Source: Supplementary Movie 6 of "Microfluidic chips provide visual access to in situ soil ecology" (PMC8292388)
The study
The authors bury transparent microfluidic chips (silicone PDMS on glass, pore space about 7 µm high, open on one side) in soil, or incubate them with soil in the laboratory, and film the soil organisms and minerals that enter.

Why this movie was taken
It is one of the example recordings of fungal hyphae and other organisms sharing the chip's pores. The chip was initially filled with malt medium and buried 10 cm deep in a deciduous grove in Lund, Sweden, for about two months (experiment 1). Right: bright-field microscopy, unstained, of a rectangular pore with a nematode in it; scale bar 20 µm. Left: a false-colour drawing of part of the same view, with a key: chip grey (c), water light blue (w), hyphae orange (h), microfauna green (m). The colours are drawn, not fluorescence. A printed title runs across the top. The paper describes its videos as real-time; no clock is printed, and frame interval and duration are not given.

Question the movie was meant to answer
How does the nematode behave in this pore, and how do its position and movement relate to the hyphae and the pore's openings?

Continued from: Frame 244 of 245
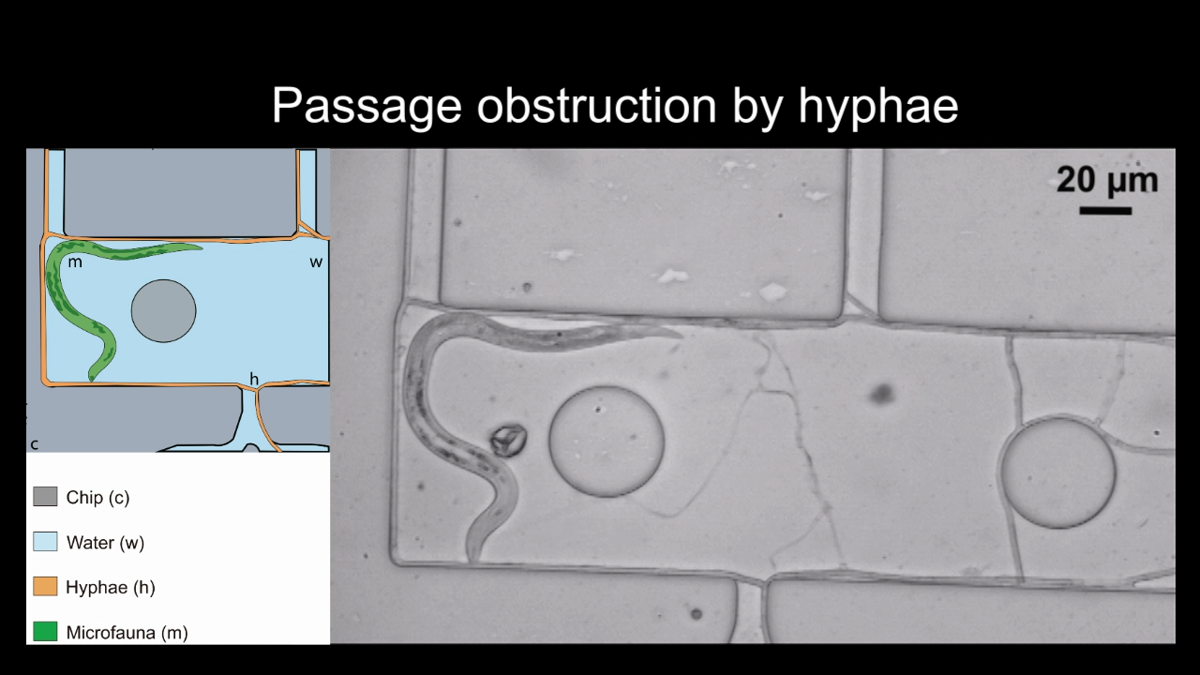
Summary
The pore holds a living nematode and a fungal network that lines its walls and crosses its open space. The worm moves by contracting body-wall muscles on alternate sides against internal pressure and an elastic cuticle; hyphae are stiff enough to serve as footholds or barriers. No clock is printed, so times are frame numbers.

The worm first deepens its head bend (frames 1–28), holds it to about frame 40, then swings the head the other way, abruptly at frames 73–79, when the tip meets the lower wall. The tip stays on the wall to frame 244, creeping about 1.5 µm toward the closed end.

The front half of the body bends slowly throughout and nearly stops only after about frame 226. After contact the neck leans 3–5 µm toward the closed end. Over the whole movie the trunk about 75 µm behind the head shifts nearly 5 µm toward the end wall and lower wall, while the shoulder, about 103 µm behind the head, moves 2.5 µm away from the end wall. One long trunk curve thus becomes two tighter bends. The tail half stays within about half a micron, so there is no travel. The hyphae neither bend nor visibly grow.

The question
The movie answers this partly. Behaviour is clear: the worm sweeps its head to the wall (frames 1, 55, 79), then keeps its tip there while neck and trunk slowly change posture (107, 164, 226). Its position is clear too: it is curled in the closed end, its back beside a hypha-crossed side opening, its tail pointing toward hyphae that cross the pore about 30 µm away. Lining hyphae cross all three openings in view, which fits the authors' caption that a hypha blocked all entrances of the pore.

Obstruction of this worm is not demonstrated. It neither enters an opening nor pushes against a crossing hypha. The wall it touches appears hypha-lined, but solid chip lies behind, so the fungus cannot be singled out as the barrier.

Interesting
1. The trunk began to shift before the head met the wall, so contact cannot have started it. The neck bend also moved about 15 µm tailward, like the front of an undulation that never passed to the tail. I am confident of the movement, unsure whether muscle activity or slow relaxation drives it. Imaging muscle calcium in a labelled species confined in the same chip could tell.

2. The worm is sluggish. In the paper's Movie 19 another nematode among hyphae reshapes its whole body repeatedly. In *C. elegans*, microfluidic chambers that slightly compress the animal increase bouts of quiescence nearly fourfold (PMC6834590), so the shallow pore itself, rather than fungus, might quiet this worm. That is a guess; filming worms in hypha-free pores of the same height would test it. It is only about 215 µm long and 10 µm wide with no obvious vulva or eggs, so a juvenile near a moult or a small adult is also possible.

3. The round body beside the neck, about 15 µm across, has three ridges meeting inside. It could be a plant spore with a three-armed scar, a collapsed pollen grain or a cyst. The worm's flank closes on it and it does not move, so it is probably wedged or attached; its identity is a guess. Focus stacks, wall stains or DNA sequencing could help.

